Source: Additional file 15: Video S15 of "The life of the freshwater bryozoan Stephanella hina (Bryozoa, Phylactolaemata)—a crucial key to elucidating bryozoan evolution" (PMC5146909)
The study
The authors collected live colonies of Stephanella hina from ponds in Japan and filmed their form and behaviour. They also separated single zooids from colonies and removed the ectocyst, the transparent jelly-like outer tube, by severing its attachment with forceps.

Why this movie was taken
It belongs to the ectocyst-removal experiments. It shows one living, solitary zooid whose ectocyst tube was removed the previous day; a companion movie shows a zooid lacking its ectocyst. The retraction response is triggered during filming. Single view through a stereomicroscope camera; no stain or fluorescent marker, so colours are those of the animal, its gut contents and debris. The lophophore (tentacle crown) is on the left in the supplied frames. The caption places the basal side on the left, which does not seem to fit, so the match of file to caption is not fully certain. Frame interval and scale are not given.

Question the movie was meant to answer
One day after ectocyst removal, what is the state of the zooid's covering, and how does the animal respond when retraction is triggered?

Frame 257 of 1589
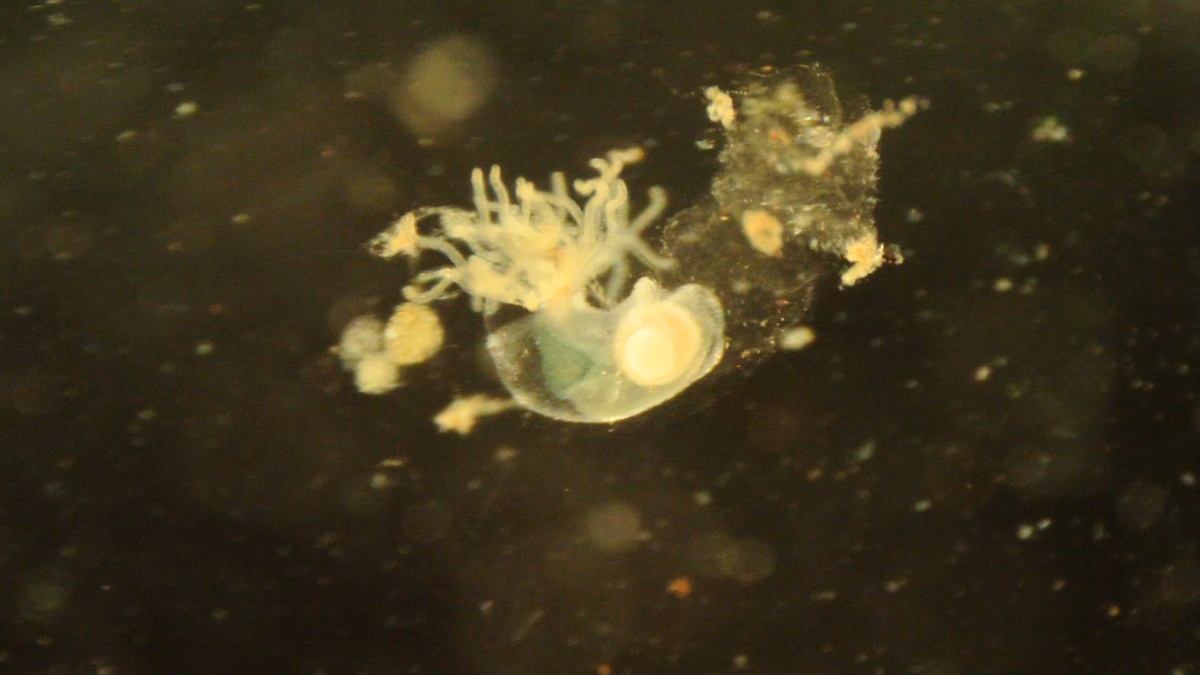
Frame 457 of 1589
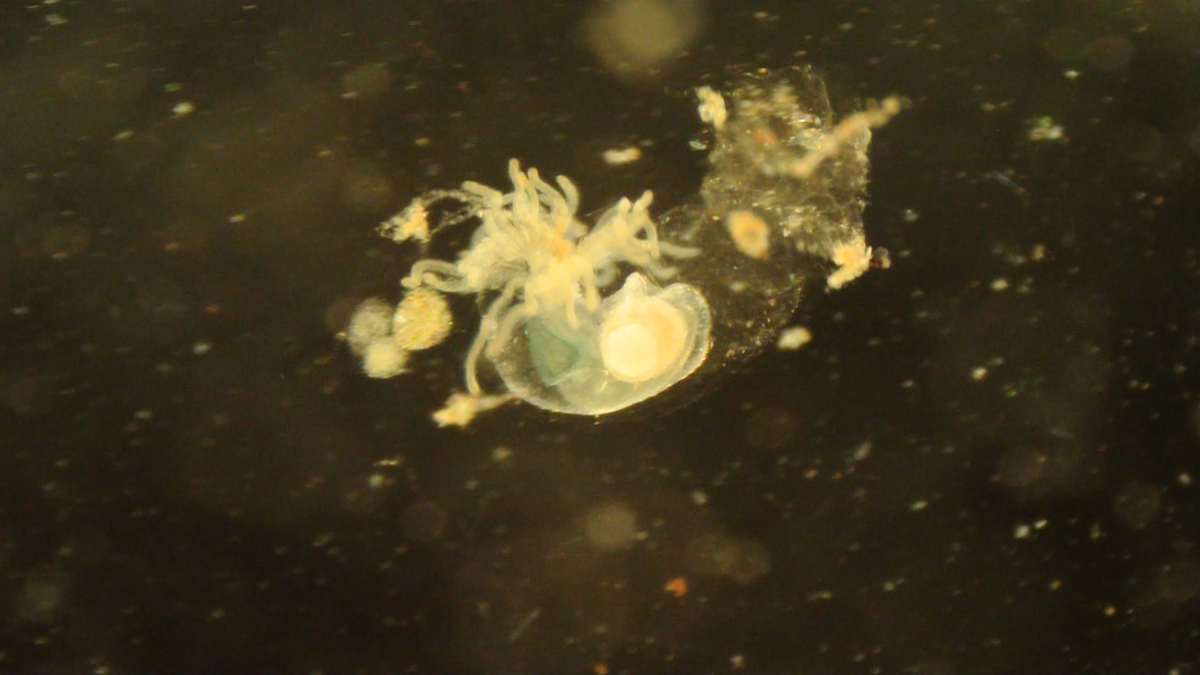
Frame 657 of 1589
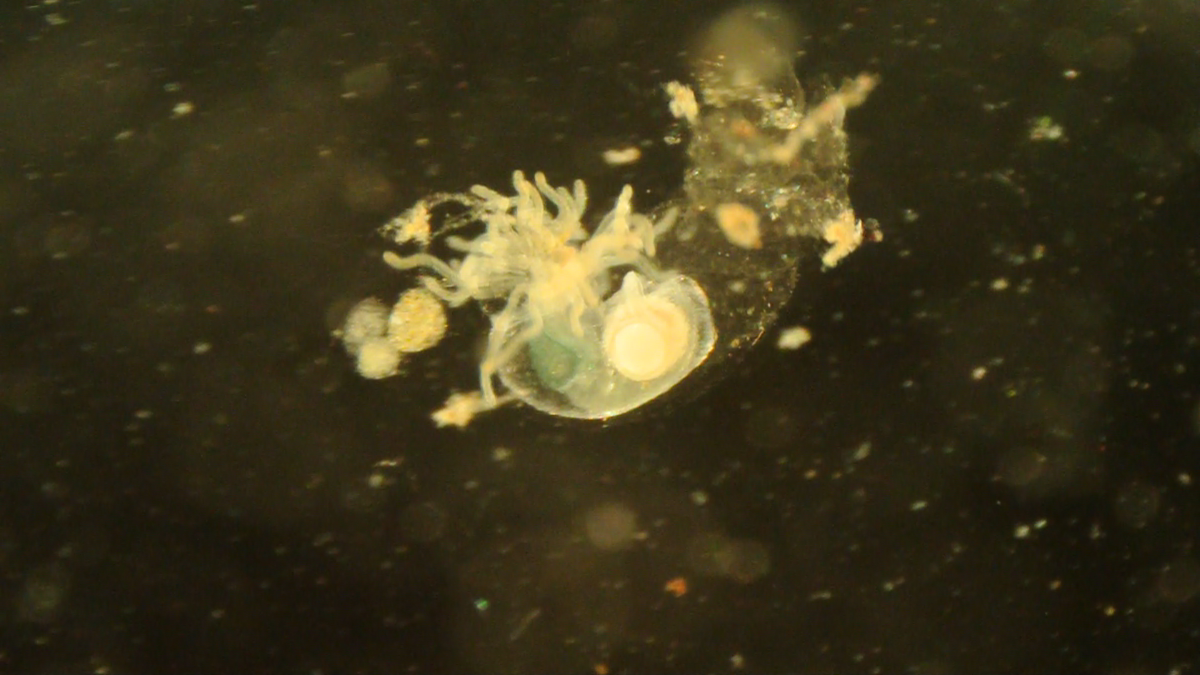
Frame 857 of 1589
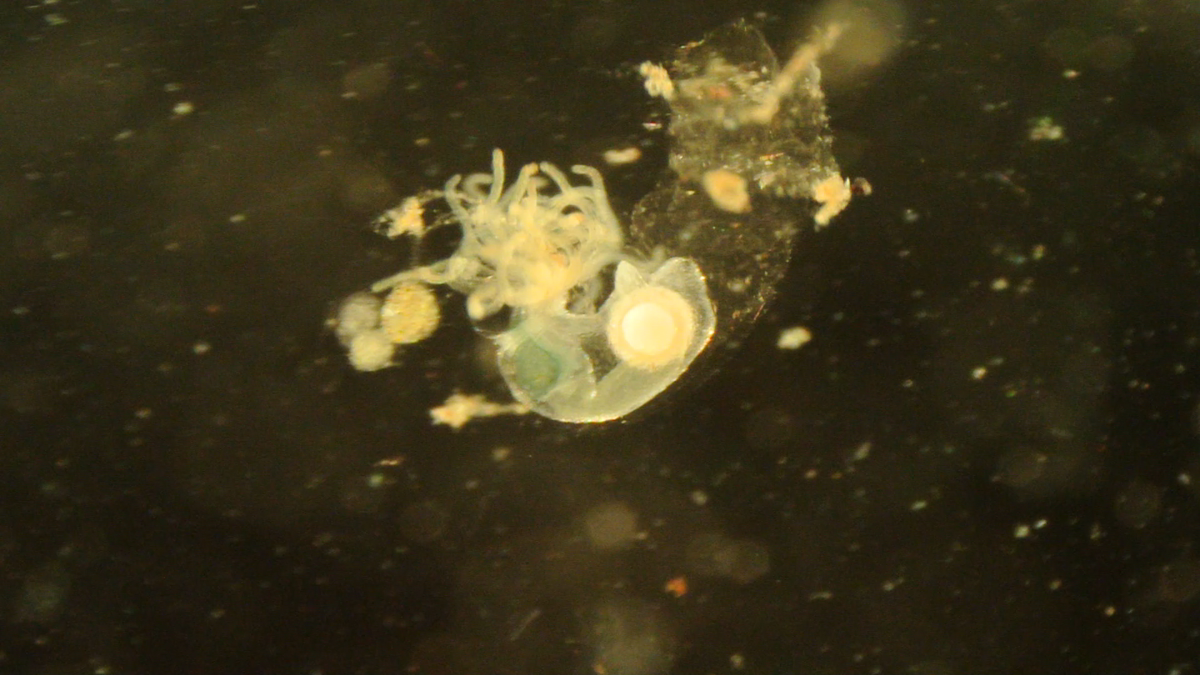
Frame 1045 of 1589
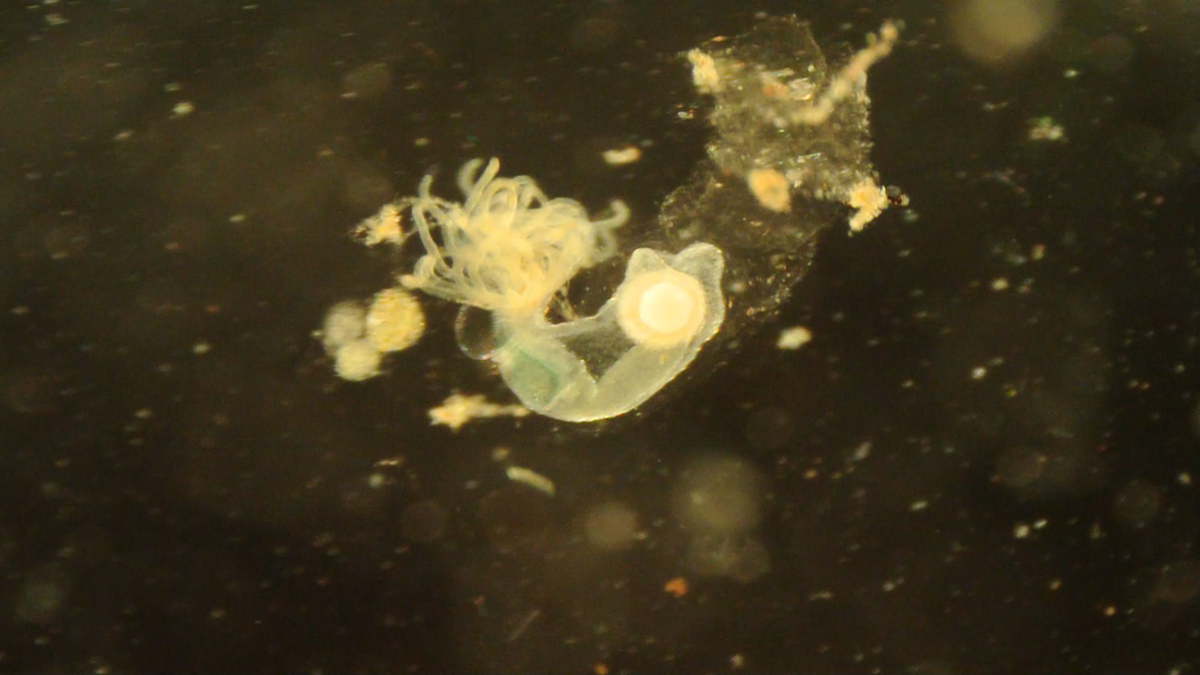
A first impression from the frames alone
Tentacles pass from short and stubby to long and inward-coiled, at about the time the gut moves back out. Seen: the tentacles are long, thin and hooked at 91-137, look shorter, thicker and more separate at about 257-726, and by 817-908 are long, thin and coiled inward in a rounded ball that persists to the end. The change falls within about 772-863, the period when the gut segment slides toward the distal wall and clear coelom opens beside the round body. Earlier notes treat the tentacle movements as separate local flexions, but this one involves the whole crown. Known: phylactolaemate tentacles have longitudinal muscles and a fluid-filled lumen continuous with the lophophore coelom. Inference: stubbiness could be sustained shortening or low pressure in the tentacle lumen, and the switch could be fluid returning to the lophophore or a central relaxation signal. Tilt toward the viewer could create some of the apparent shortening.

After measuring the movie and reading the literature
Tentacle crown folds inward as trunk re-lengthens
In one recovery by one bryozoan that had lost its tube, the exposed tentacles folded inward into a ball as the trunk began to lengthen again, but no thick-to-thin change could be measured and at least part of their stubby look came from viewing angle.

This rests on one recovery by one animal; the decisive tests (two views, dye, repeated taps) cannot be run on this movie, and the companion S14 movie does not show the effect where its crown is visible.

A zooid of Stephanella hina, a day after loss of its jelly tube, is tapped. It shortens and bends its trunk but leaves its tentacles outside. The first reader saw tentacles go from short and thick to long and coiled as the gut moved out, and suggested pressure or a central signal.

The change of posture is real in this recovery. The gut sits close to the round body until about frame 650-667, then slides away (70 to 208 px). Motion in the crown box rises persistently from 676 and peaks at 745, with flat background, although that box also includes the moving lophophore base. Tentacles bend inward one after another and form a lasting knot by about 860-907. This begins earlier than reported.

Thick-to-thin is not supported. Width stays near 11-12 px across the change, while 20% and 41% artificial enlargement is recovered in 6 of 6 frames; smaller changes could be missed. Projected lengths are similar before (153-158 px, one tentacle) and after (162-169 px, two others). The crown is nearly face-on at 340-652. The one tentacle followed through the change shrinks from 158 to 84 px in projection while its tip disc swells, as when turning end-on. Foreshortening is thus shown for 1 of 1 tentacle followed and inferred for the rest.

Several results cut against a pure viewing-angle account. Tentacles were thinner before the tap (10.4 against 11.5 px) and longer at frame 73 (239-251 px) than in any later trace, so some real shortening after the tap is possible, though earlier than the reported switch and confounded by tilt and focus. Upper-fan width rose to 12.5 px at 740-820. One left tentacle reached further out between 778 and 859, probably by uncoiling. The ball also outlasts re-extension.

In S14 the zooid re-extends with a splayed crown, so re-extension alone does not require balling. In tubed zooids the crown emerges as a straight bundle. The paper describes trunk shortening and the protrusion mechanism, not crown posture here. Published anatomy gives both tentacle muscles and coelomic continuity, so it cannot choose between causes.

I conclude that an exposed crown folded inward near the time of trunk recovery, probably by ordinary flexion. A pressure switch is unlikely, a central signal is untested, and interest is low.

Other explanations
1. Pressure or muscle-length switch at 650-900 (about 12%). For: lateral tentacle coeloms are largely confluent with the body cavity (PMC7654017); a clear bulge appears at the lophophore base from about 859; one left tentacle reaches further out at 778-859. Against: width does not fall; traced lengths of 153-158 px before and 162-169 px after are similar, though on different tentacles. Changes under about 20% not excluded.
2. Modest lasting shortening soon after the tap, before the switch (about 40%; compatible with the main explanation, so the figures need not sum to 100). For: width 10.4 to 11.5 px, lengths 239-251 to 150-190 px. Against: different field position, tilt and focus.
3. Central signal (about 10%). For: crown motion rises 9-26 frames after the gut's turn. Against: tentacles bend over about 180 frames, not at once; the two measures are not fully independent; no neural test possible.
4. Passive carrying of the crown by trunk rotation (about 15%). For: the motion box includes the moving base. Against: separate tentacles bend in different directions at different times.
5. Drift, focus or splice artefact (under 3%): debris is static and no splice was found.

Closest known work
Nearest: PMC5146909 (source paper, opened): same movie; trunk shortening and the protrusion mechanism are reported. Left as new: only the timing and inward folding of the exposed crown in this one recovery. PMC7654017 (passages opened): S. hina anatomy, tentacle muscles, tentacle coeloms largely confluent with the body cavity, occlusion of the tentacle coelom by bulging cells in retracted animals; fixed material, no live time course. PMC5688826 (passages opened): frontal and abfrontal tentacle muscle bands in other phylactolaemates; no such behaviour in the passages read. PMC9580149, PMC6105306, PMC4603689: search openings only. Searches 25-27, 32, 33 and 37 found no match, but cover titles and abstracts of open papers only, so older behavioural literature is not covered.

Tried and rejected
Skeleton/distance-transform width and free length: contaminated by debris threads, trunk edge and a floating particle; replaced by perpendicular FWHM with a magnification control. Its medians, 11.2-14.1 px, also showed no thick-to-thin step at 650-910, but dipped at 450-550 where debris threads entered. Upper-fan width after 910: SD 2.8, not used. Tip size at 739: no valid profile. Folder 'other3' was present but of unestablished identity and not used (the viewer rejected it). Splice check by frame differences: only tool frames stand out. Automatic tentacle tracking was not done because the crown overlaps itself. Not run: two-view tracking, dye, repeated taps, crown motion with trunk motion removed.

